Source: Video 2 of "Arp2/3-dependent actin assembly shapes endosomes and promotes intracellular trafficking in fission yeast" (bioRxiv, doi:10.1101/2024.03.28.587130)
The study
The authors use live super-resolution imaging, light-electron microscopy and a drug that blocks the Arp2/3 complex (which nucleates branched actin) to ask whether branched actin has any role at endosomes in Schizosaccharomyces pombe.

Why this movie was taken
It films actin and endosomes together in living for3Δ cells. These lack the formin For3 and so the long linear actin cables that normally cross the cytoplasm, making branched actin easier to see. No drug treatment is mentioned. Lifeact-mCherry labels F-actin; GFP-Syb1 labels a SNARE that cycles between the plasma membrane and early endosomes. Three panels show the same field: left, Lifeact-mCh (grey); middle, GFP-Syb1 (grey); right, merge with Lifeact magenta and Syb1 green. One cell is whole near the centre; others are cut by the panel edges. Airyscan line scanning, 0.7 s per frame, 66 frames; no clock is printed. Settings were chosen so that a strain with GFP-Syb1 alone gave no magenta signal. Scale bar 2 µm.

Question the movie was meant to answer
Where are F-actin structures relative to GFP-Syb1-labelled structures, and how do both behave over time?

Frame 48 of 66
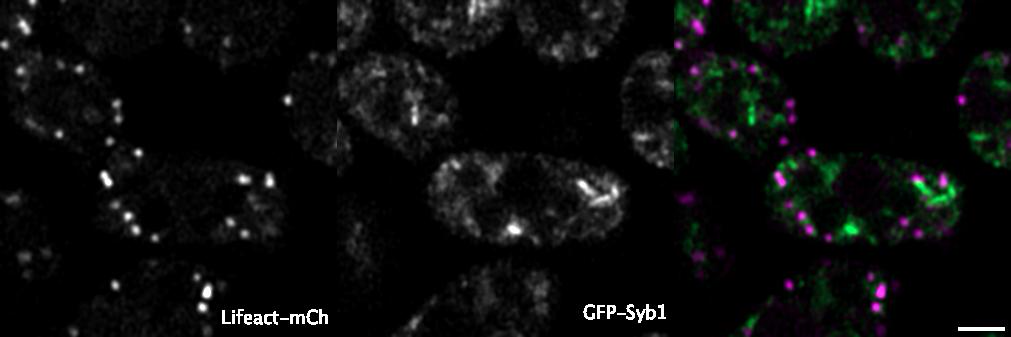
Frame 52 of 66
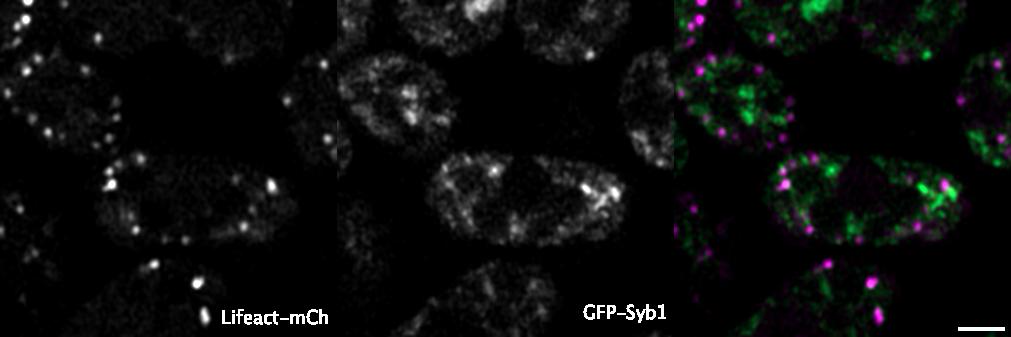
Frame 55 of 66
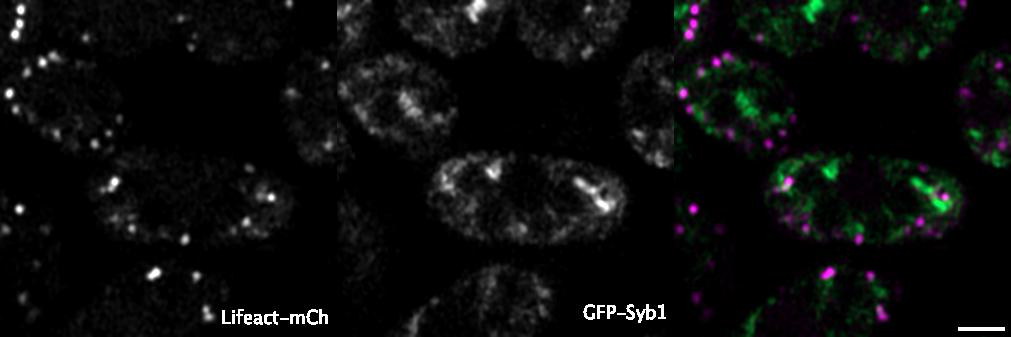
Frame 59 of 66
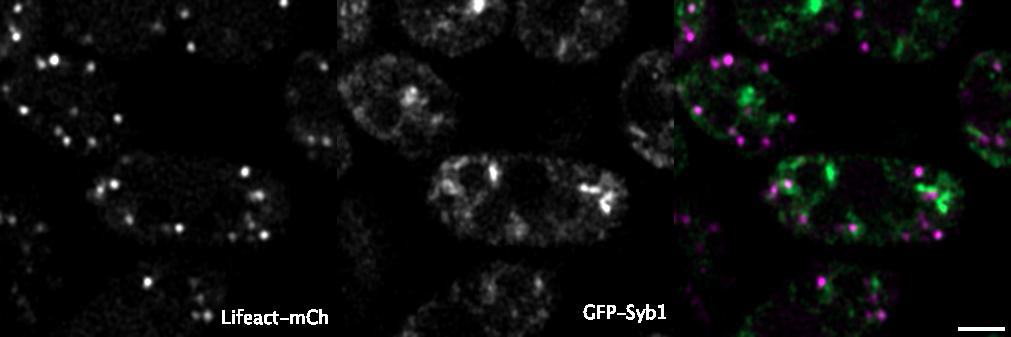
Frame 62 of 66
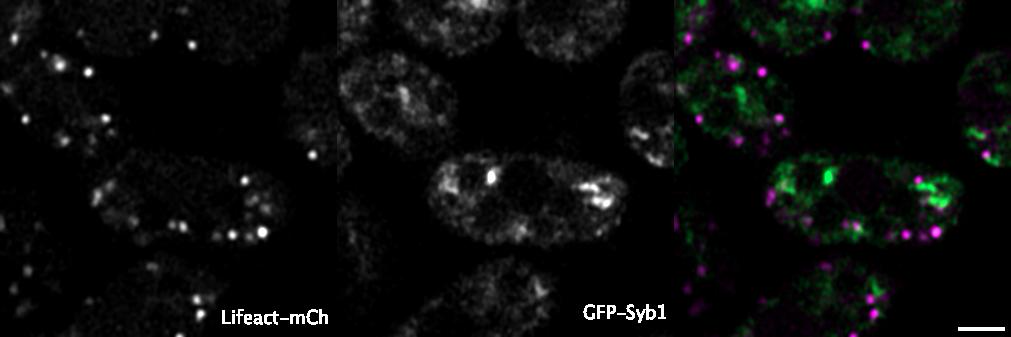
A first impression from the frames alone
F-actin gathers at the junction of an endosomal tubule as the tubule hinges. Seen: a tip-side patch and a weaker inner focus close on the tubule (frames 53-56) and form one bright structure over the segment junction (frame 58). It dims by frame 59 as the membrane bends into a short inner bar and a branched tip-side element. Known: branched actin helps shape and divide endosomal tubules in animal cells. Inference: actin may act at a preferred membrane site here. My notes put the rise in total actin at only about a fifth, so two existing patches gathering could explain most of the brightening. It is one event, in one optical section.

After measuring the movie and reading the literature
Actin patch sits where an endosome tubule parts
In one event in one yeast cell, a bright actin patch drifts inward, merges with a weaker actin spot at the join between two pieces of a tubular endosome as the pieces appear to part, and then fades; the authors already show this event in Figure 3C, and other partings in the cell had actin no more often than chance.

Three tests that this claim needs cannot be run here: a coat marker to say what the patch is, volumes to separate bending from rotation, and fast imaging under acute CK-666 to test cause. What follows is one event in one cell in one plane.

Fission yeast early endosomes are restless tubules, and each cell pole is crowded with actin patches that drive endocytosis. The first reader picked a moment when the two meet, and it is real. A bright patch that sat near the cell edge moves inward, from 0.3-0.6 um deep to about 1 um at frame 58, and joins a weaker focus at the join between two Syb1 segments. In that frame Syb1 at the join falls from about 0.6 to 0.36 of the dimmer end, and the gap lasts to frame 61. Actin at the join is the highest of frames 40-66, and fades over about 3 s.

Total local actin rises only about 15%, in a saturated display, so two existing spots meeting explains most of the brightening. The weaker focus may itself be older: weak foci link back beside the tubule to frame 41, although two links are ambiguous.

Is actin the cause? The shape is not new: at one threshold the pieces are also apart in frames 46-48 and 51-53. But a lower threshold leaves only frame 47, and weak actin lay near the join at 45-47, so these are imperfect actin-free examples. A count is fairer. Across this cell, splits carried actin at the gap in 3 of 11, 6 of 12, 5 of 9 and 2 of 7 cases at four thresholds, never above time-shifted expectation. Syb1 changes no faster near actin, though synthetic coupling is detected. Video 3 gives 9 of 53 (p=0.14), 0 of 9 and 0 of 5, a weak test. These counts are too small to exclude a moderate role, and the deepest gap does follow the most actin.

My inference (about 0.5) is that a patch, possibly the shell of an incoming endocytic vesicle, reaches an already mobile endosome and disassembles there. Chance overlap gets about 0.25; actin on the endosome helping to part it, about 0.2.

The source paper already shows this event. Figure 3C runs through frames 53-60, with an arrowhead on the same focus, described as a site of remodelling. The text notes actin at tips and constrictions and itself raises the vesicle alternative. Confined actin at endosome bud necks is known in mammalian cells (PMC9274145). The finding is the authors' own example; what I add is a small negative count.

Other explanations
(a) Actin on the endosome helps part or bend the tubule (the authors' preferred reading), about 0.2. For: inner focus grows at the join over 53-56; peak actin coincides with the gap; CK-666 reduces endosome volume and rounds endosomes (Figure 1; text). Some other splits at this join also had weak actin close by (Lifeact maximum 93 at 45-46, 82 at 46-47), so they are not clean actin-free cases; 50-51 is (22-23), but only at thresholds 130-150. Against: no excess of actin at splits or of change near actin; CK-666 also blocks endocytosis.
(b) Chance overlap or projection in a crowded pole, about 0.25. For: actin covers 0.192 of bright Syb1 pixels at the pole against 0.207 +/- 0.032 after time shifts; splits have actin at chance rate. Against: actin sits at the join for several frames.
(c) Rotation or drift through the section rather than bending or cutting: untested, compatible with any of the above.
(d) Bleed-through or splice artefact: under 0.05; actin peak and Syb1 gap are complementary, no splices, and the authors report a GFP-only control.

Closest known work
Nearest: the source preprint 10.1101/2024.03.28.587130 (opened): same event, frames and claim. Left as new: only my small count that splits carry actin at about chance rate in this cell.
PMC9274145 (passages opened): COS-7 cells; ARP2/3, actin and coronin 1C confined at the endosome bud neck, with scored fission events. Same: branched actin where membrane parts. Differs: mammalian late endosomes, WASH.
PMC4775215 (passages opened): budding yeast; endocytic vesicles and early endosomes associate with each other and with actin; CK-666 changes endosome motility little. Differs: cable-based, no tubule parting.
PMC7265315 (passages opened; abstract): Arp2/3 inhibition moves sterol to Syb1 compartments; no junction event in passages read.
PMC11245118 (abstract only): INF2 actin before organelle fission.

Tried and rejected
Excess Syb1 change near actin: none (cell p=0.76, interior 0.86, pole 0.65; positive control detected). Excess actin at splits: none in Video 2 (four thresholds) or Video 3 (three thresholds). Claim in my first draft that earlier partings were actin-free: weakened, because they depend on threshold and two had weak actin nearby. Claim that the inner focus first appears on the membrane: withdrawn, since weak foci can be linked back to frame 41. Automated hinge angle: noisy, 120-176 degrees, junction misplaced at frame 56. Small-disc sums dip at 57 because the structure exceeds the disc. Splices, bleaching, focus steps: none.

